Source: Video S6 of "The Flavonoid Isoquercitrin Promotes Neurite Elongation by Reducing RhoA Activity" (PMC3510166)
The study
The authors treat NG108-15 cells, a mouse neuroblastoma/rat glioma hybrid line, with the plant flavonoid isoquercitrin and test whether it affects cell shape, neurites (long thin processes) and signalling by the small GTPase RhoA. They use time-lapse imaging together with drugs that inhibit or activate the Rho pathway.

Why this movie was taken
It is the comparison for a companion movie in which the RhoA activator calpeptin is added to isoquercitrin-treated cells. Here the cells are in 40 µM isoquercitrin, with no calpeptin listed. It is a single grey-scale, transmitted-light field with no fluorescent marker, carrying a Cell-IQ label (the live-imaging system). Cells were seeded on a laminin-coated surface. Filming started after 49 h of incubation. The caption says it lasted 60 min, but the printed clock runs from 0h 00min 00s to 1h 22min 24s; the reason for the mismatch is not given. No scale bar is shown. The file has 309 frames, of which about 78 are distinct.

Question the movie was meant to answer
What do the shape of the cells and their neurites do over about an hour in isoquercitrin when no RhoA activator is added?

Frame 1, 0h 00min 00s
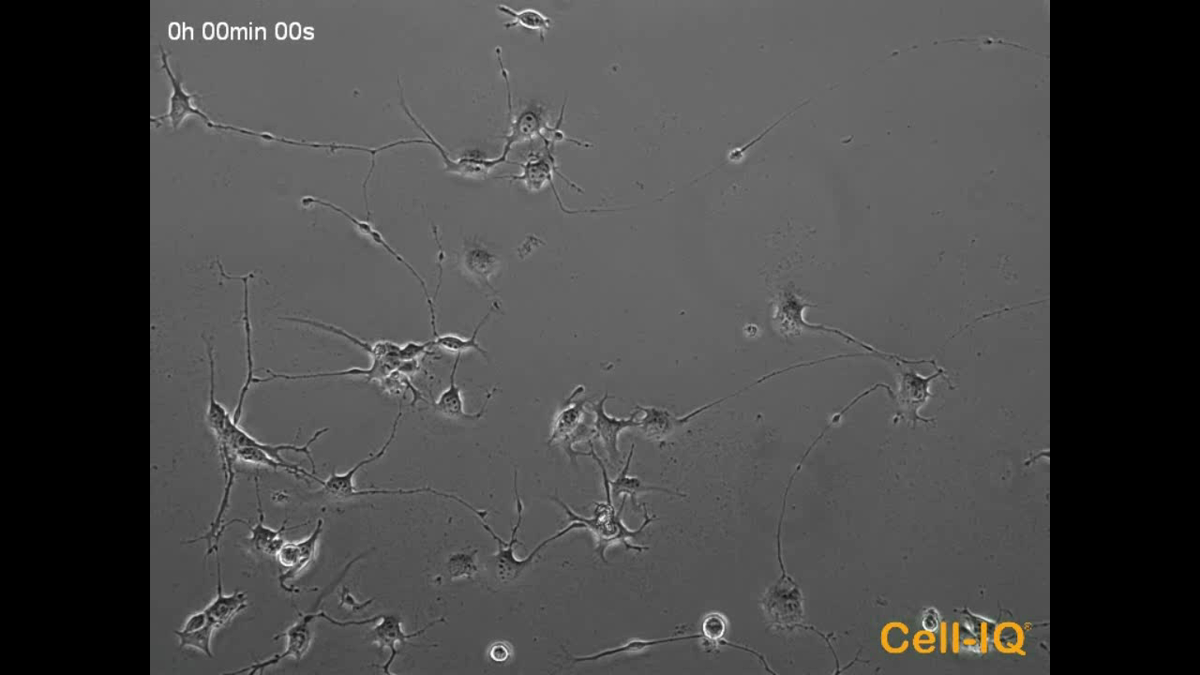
NG108-15 cells are dividing neuroblastoma-glioma hybrids that can take on a neuron-like form. Microtubules support each neurite along its length, actin drives exploration at the growth cone, and integrins that bind laminin anchor it to the surface. In neuronal cells generally, active RhoA opposes this outgrowth. Through its kinase ROCK it raises myosin II contractility, which pulls neurites back and rounds the soma. This film asks how stable the neurites are over about an hour in isoquercitrin when nobody adds a RhoA activator, so that any collapse in the calpeptin movie can be judged against it.

After 49 h, most cells are in an extended, adherent state. Their somata are spread and angular, and many neurites run for several soma lengths, some branching, beaded with swellings or ending on a neighbour, as between the clustered cells in the close-up. The swellings may be cargo or local thickenings. Such long processes suggest that extension and adhesion have outweighed contraction, which fits low RhoA activity but does not measure it. The culture is mixed: a few cells are flat with almost no neurites, and several are round and phase-bright, so probably mitotic, loosely attached or dying. One frame cannot show whether neurites are growing, holding or retracting, nor isoquercitrin's contribution, since no untreated cells are shown.

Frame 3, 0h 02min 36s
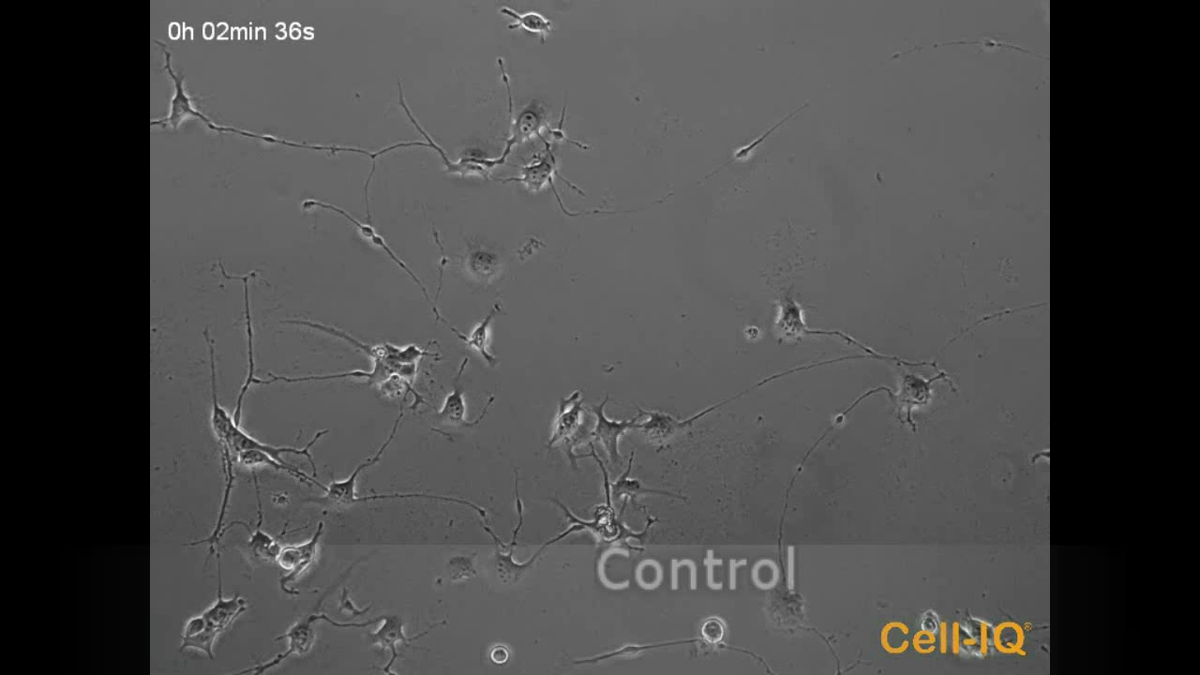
The neurite network holds while a few cells rearrange at its edges, so this adherent state is steady but under tension. The clearest change is beside the cluster left of centre. A small spindle-shaped cell lying against the cluster has come free, swung from horizontal to nearly upright and shifted away. The long neurite that ended near the cluster now runs obliquely to this cell, and the cell below no longer clearly reaches it. A move this large within 2.5 min looks more like an adhesion letting go and stored actomyosin tension recoiling than new outgrowth, but active crawling is possible.

At upper right, the bead on a very long process has become teardrop-shaped and shifted slightly outward along it. The process beyond the bead is so thin that its faintest stretch drops out here, which shows the limit of the contrast rather than a break. Most other long neurites keep their length and branching, with no general rounding. "Control" here presumably means no calpeptin, since the caption lists isoquercitrin.

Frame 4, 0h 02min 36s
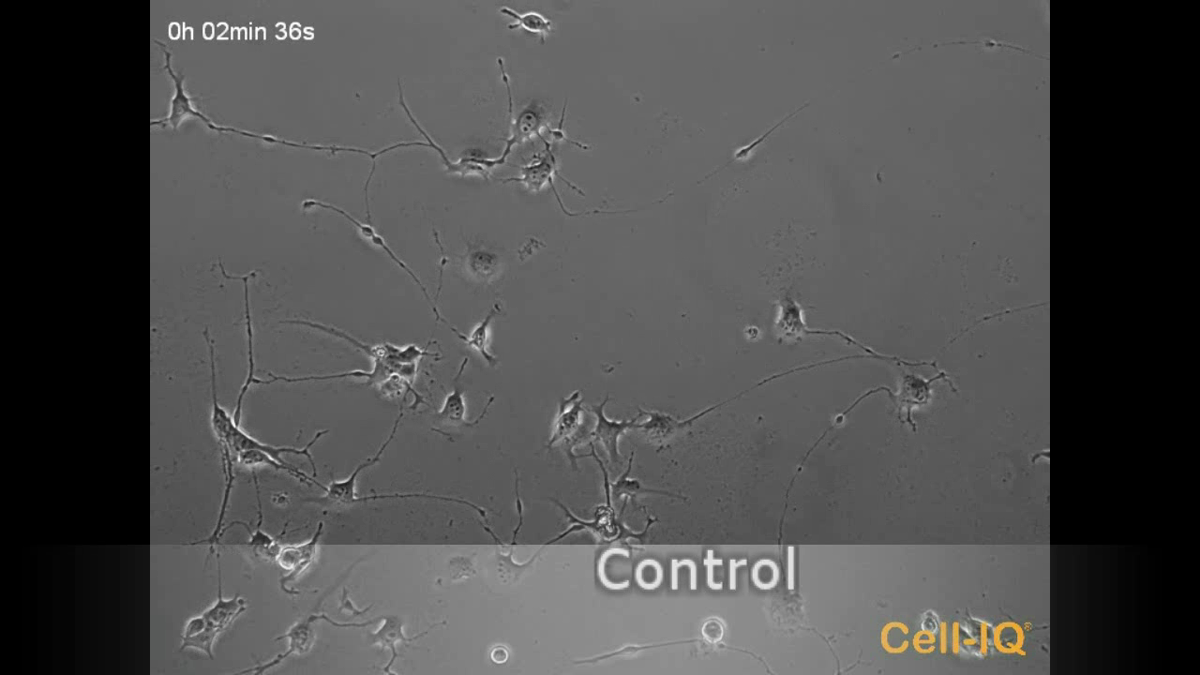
The cells have had no time to change: the clock still reads 0h 02min 36s, and every soma, branch and bead in the central group holds its place while the title brightens over the field. This is the same biological moment held on screen, so it is not evidence that the neurites are stable, and the paler cells beneath the title band have not thinned or flattened.

The repeat does bear on the very long process at upper right. A faint thread can be made out here running from the upper cluster's neurite toward the teardrop-shaped bead, so that process sits close to the limit of what this contrast resolves, and a short stretch that drops out should not be read as a broken neurite. Whether adhesion keeps balancing actomyosin tension can only be judged once the clock advances.

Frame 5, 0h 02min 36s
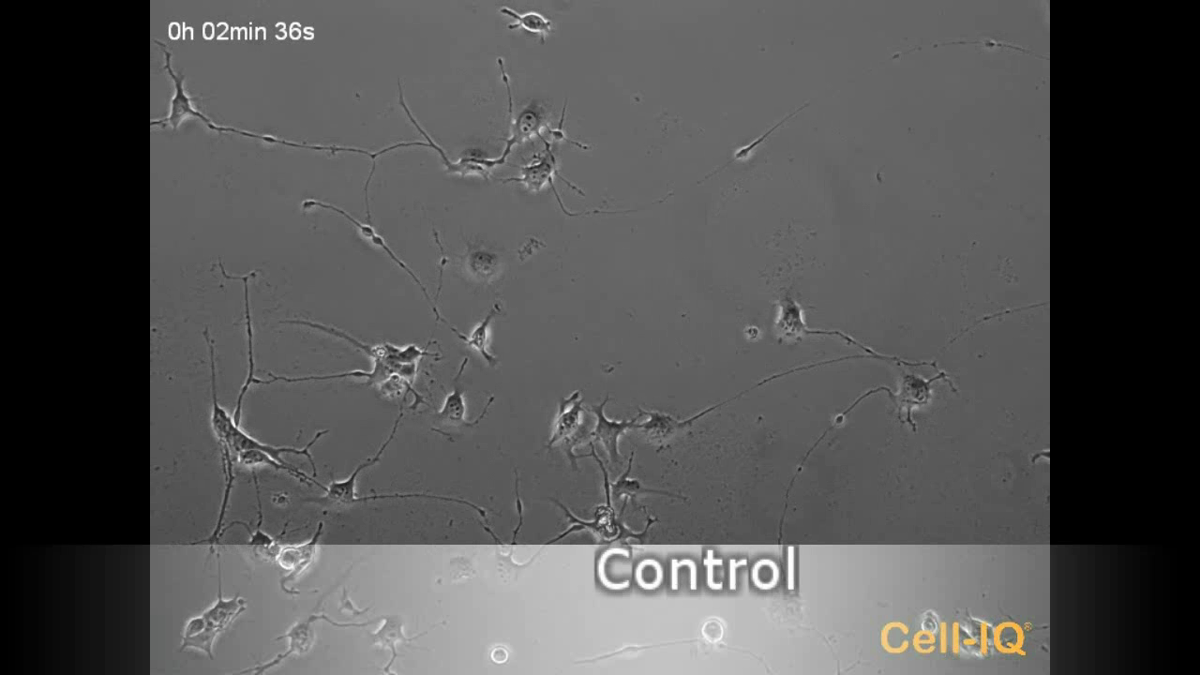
No biological time has passed: the clock still reads 0h 02min 36s, and the somata, neurites and beads keep the same outlines while only the title band brightens. The apparent fading of the cells beneath that band is therefore not flattening or detachment, and the unchanged neurites say nothing yet about how well adhesion resists actomyosin pull.

The held image does give a useful starting point in the lower central group. One cell there has a bright, lumpy soma yet still carries several extended, branched processes, whereas its neighbours are flatter and angular. A thick or partly rounded soma can thus coexist with neurites here, so soma brightness alone should not be read as neurite collapse or high RhoA activity. This cell may be contracting, blebbing or overlapping another cell; only later frames can separate these.

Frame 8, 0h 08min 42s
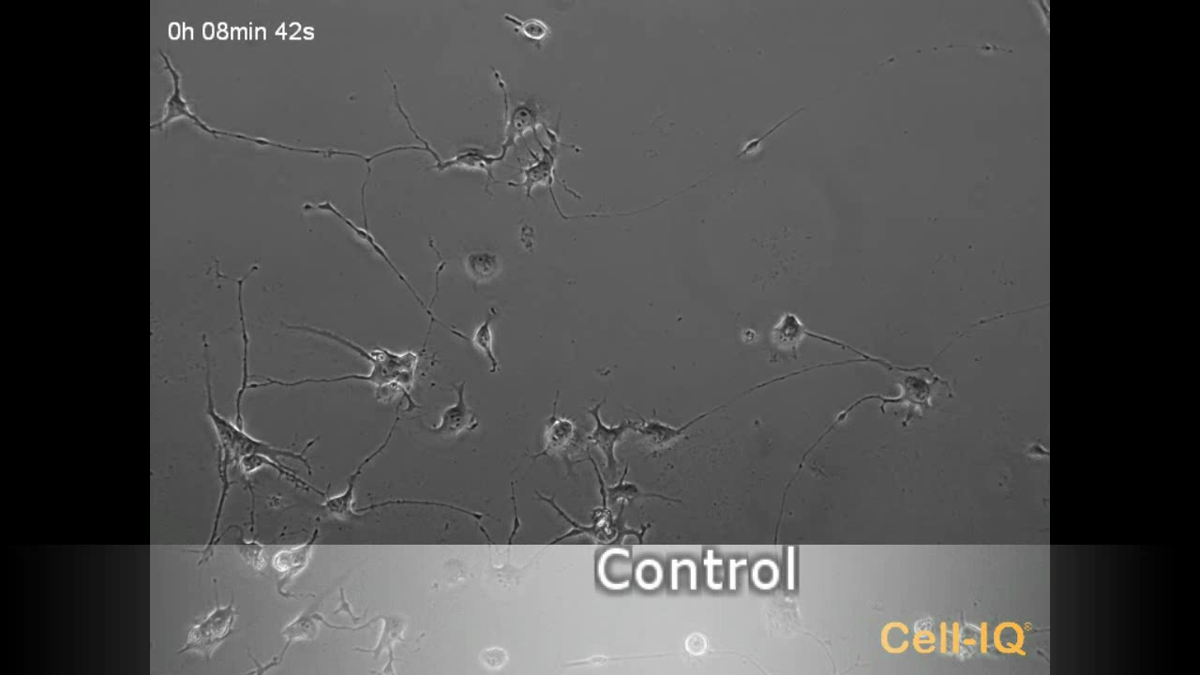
Over these six minutes the cells remodel locally while the long neurites persist, so this is ongoing turnover rather than general collapse. In the long beaded neurite at upper left, the curved distal segment has pulled straight, its paired swellings have flattened, and a triangular thickening now sits just behind the tip bead, which stays in place. This fits tension in a process still anchored at its end, though redistributed contents could also reshape the swellings. On the forked neurite below, one terminal arm looks slightly longer while the other has thinned, probably branches competing for adhesion.

Somata change in both directions. The cell right of the clusters has rounded but keeps its long neurite, and the small cell beside the left cluster has drawn in its side processes, so isoquercitrin does not abolish contractility here. At the bottom edge, by contrast, a small phase-bright cell has lost its ring and flattened into a broader one, so a rounded cell can still attach and spread.

At upper right, the thread reaches the bead clearly; the bead has shifted farther outward, perhaps by transport or tension.

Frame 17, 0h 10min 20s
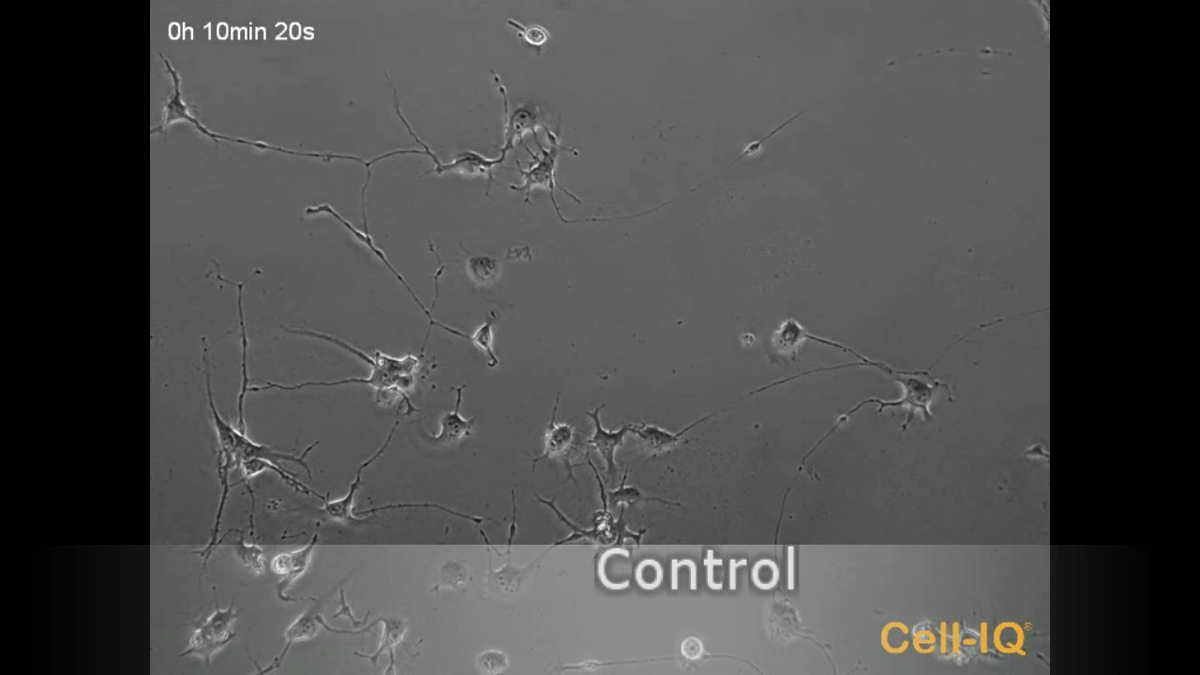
Contraction is acting cell by cell over these 98 seconds while the long neurites hold their length. The small cell beside the left cluster shows it best: its broad, tapering upper process has narrowed to a thin stalk with a forked tip, and its soma has become rounder, with short spikes. The tip has stayed roughly in place, so cytoplasm was probably drawn back into the soma by cortical actomyosin while the tip adhesion on laminin held.

The spindle-shaped cell nearby has become more triangular, its side drawn out toward the neurite that meets it, and its lower end has hooked. That suggests mechanical coupling to this neurite, although active spreading along it would look similar.

In the upper-left neurite, the triangular thickening and tip bead now merge into a more even thick end, with hardly any retreat of the tip. This could be contents redistributing behind an anchored tip or the gathering of cytoplasm that precedes a retraction; one step cannot decide. The lumpy lower-central cell still keeps its branched processes, so its bright soma has not heralded collapse so far.

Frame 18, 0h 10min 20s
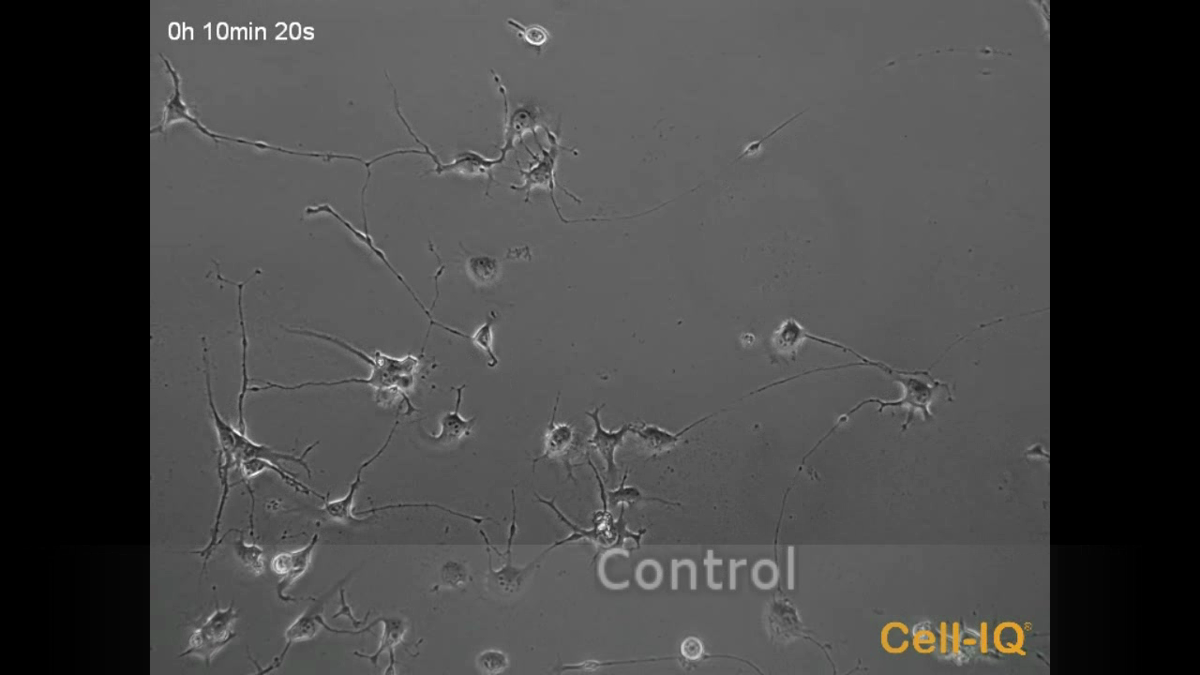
The cells have had no time to respond: the clock still reads 0h 10min 20s, and every soma, neurite and bead keeps its outline while only the title fades. This held moment adds nothing about neurite stability, and the darkening of the lower somata is the band clearing, not cells thickening or rounding.

The clearing does show more of how the cells are connected. The flat, spread cell left of the lumpy lower-central cell has dark granules or vacuoles in its soma and sends up thin, beaded processes. The lumpy cell's lower-left process reaches toward it, so the two may be in contact. Farther right, the long beaded process descending from the right-hand cell can now be followed almost to a granular soma below. It could therefore be one cell's neurite ending on the other, or two processes that have met. Such contacts could share tension between cells, but only later movement can test that.

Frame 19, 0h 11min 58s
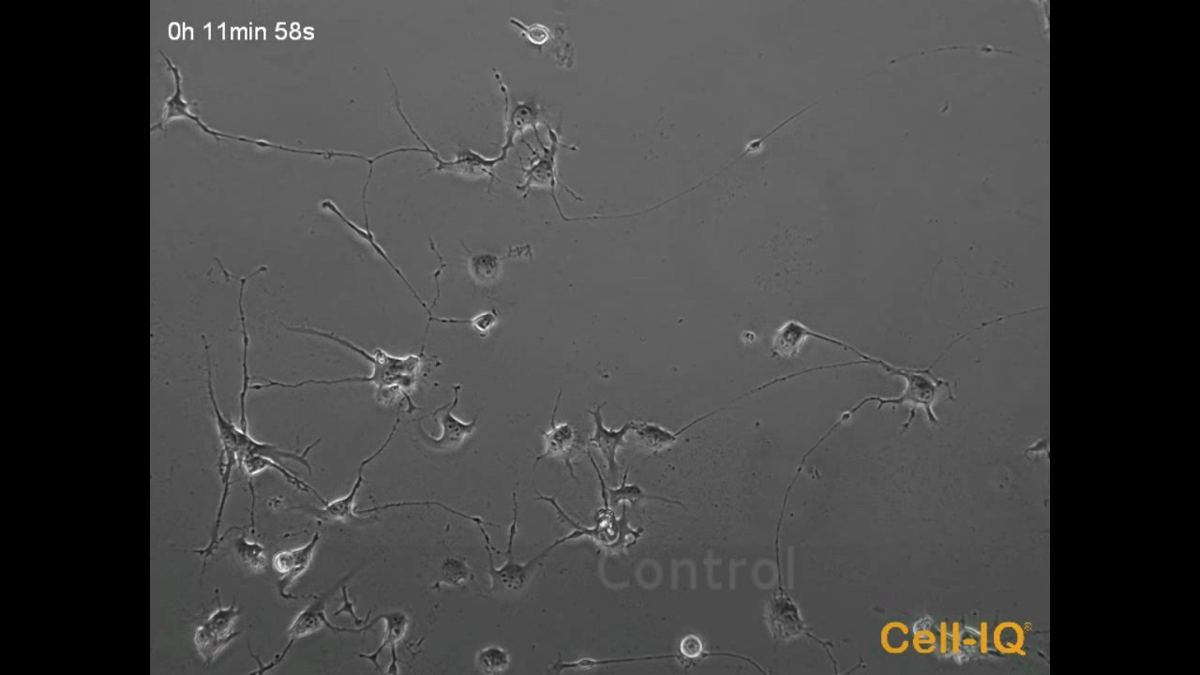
Two sites of contraction stand out in these 98 seconds, while the rest of the network holds. The spindle-shaped cell beside the left cluster has drawn in both pointed ends, including the hooked lower one, and become compact and phase-bright. Its neurite link remains as a short, straight thread, so probably its end adhesions released and cortical actomyosin rounded it while that link held.

The thick end of the upper-left neurite has now pulled back a short way to a rounded tip, with most of the shaft in place, so the thickening seen just before probably gathered as the tip adhesion began to fail. On the forked neurite, the thinned arm now looks separated from its stem, though a faint thread could remain.

Contraction is not one-way: the small cell by the cluster now extends a curved process to its left, and the rounded right-hand soma has broadened, so spreading continues alongside retraction. With the title faded, the lumpy cell's process clearly meets its flat neighbour, supporting contact.

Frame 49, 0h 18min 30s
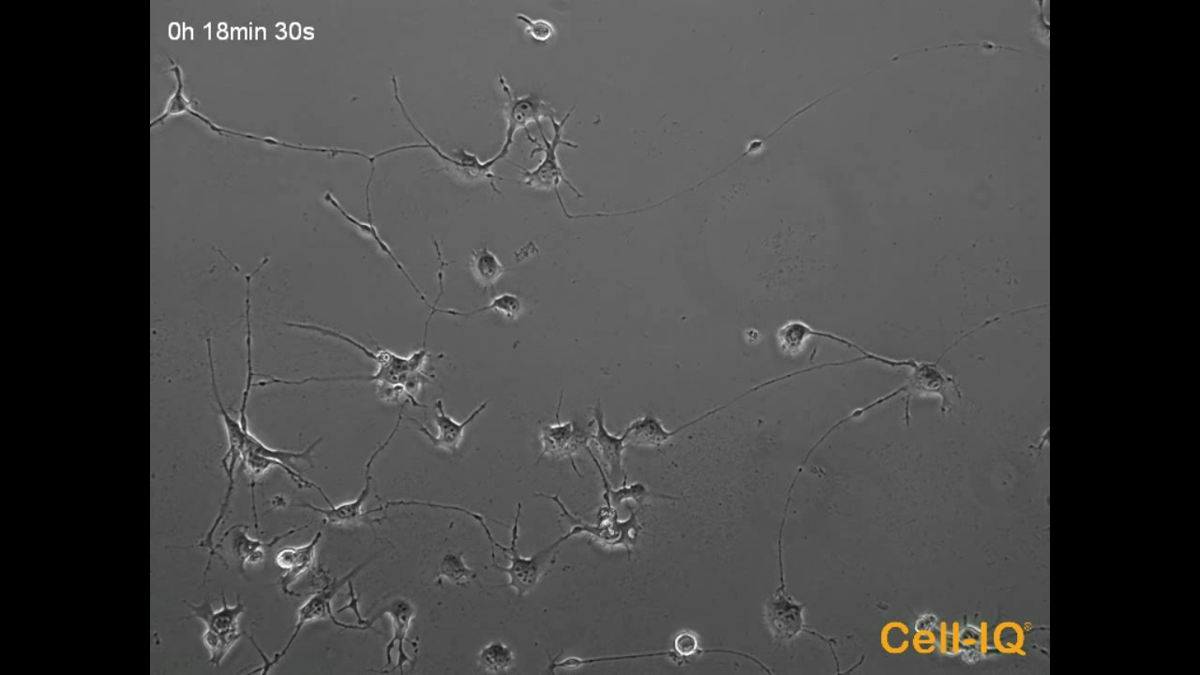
Cells that had contracted are now spreading again, so contraction here is a reversible phase rather than a lasting collapse. The compact cell near the left cluster has become darker, presumably flatter, while moving away from the neurite junction. Its link has lengthened step by step, so the soma is probably crawling on laminin and drawing out the link, although growth within the link could add length.

The small cell beside the cluster is redirecting its protrusions. A straight new process grows outward over several minutes as its upright one shortens, while its curved left rim condenses into a narrow beaded process reaching toward the neurite that descends from the cluster. Competition for actin, membrane and adhesion sites, under local Rac/Rho control, could explain this exchange, but the movie does not measure it.

Tension persists elsewhere: beside the right-hand soma, the kinked proximal part of the long beaded neurite has pulled straight. The upper-left neurite's blunt tip has slimmed without retreating further, so that retraction has paused. Most long neurites persist.

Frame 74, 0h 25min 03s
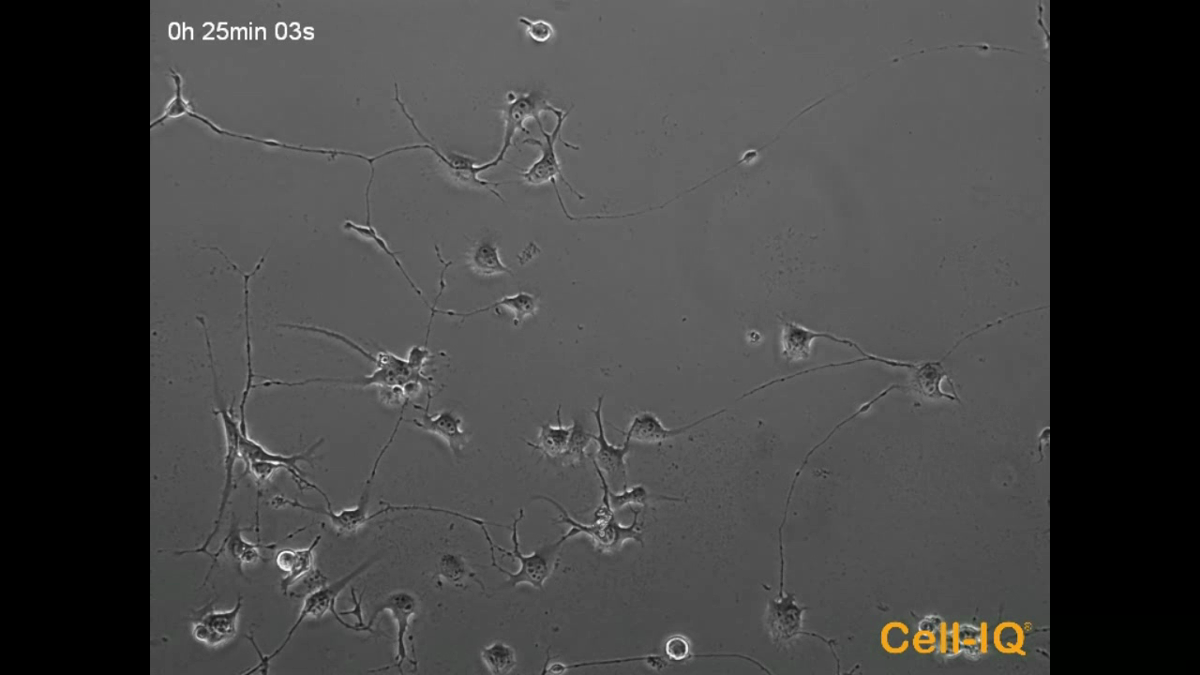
The cells are swapping states: those that had rounded spread again while other cells and processes contract, so contraction stays local. The right-hand soma has lost its bright halo and become flat and angular with its neurite intact, and the crawling cell near the left cluster is flatter and farther out on a longer link. A small soma also bulges out of the left cluster at the foot of the thread above it, probably moving along that thread.

The upper-left neurite shows the reverse. After its pause, the thick tip pulled back by about a fifth of the neurite's length within one 98 s step, then slowed at the thin process that crosses it. This step-like retraction suggests tip adhesions failing under actomyosin pull, and the crossing may brace the neurite there. The upper cluster's beaded, upward process likewise shortens to a stub.

The small cell by the cluster has lost its new straight process and spread a broad margin, so that protrusion was exploratory. At lower left, a spiky cell has rounded up. Meanwhile a slender neurite from the left-hand pair has advanced slightly and gained a swollen tip, probably a small growth cone, so extension also continues.

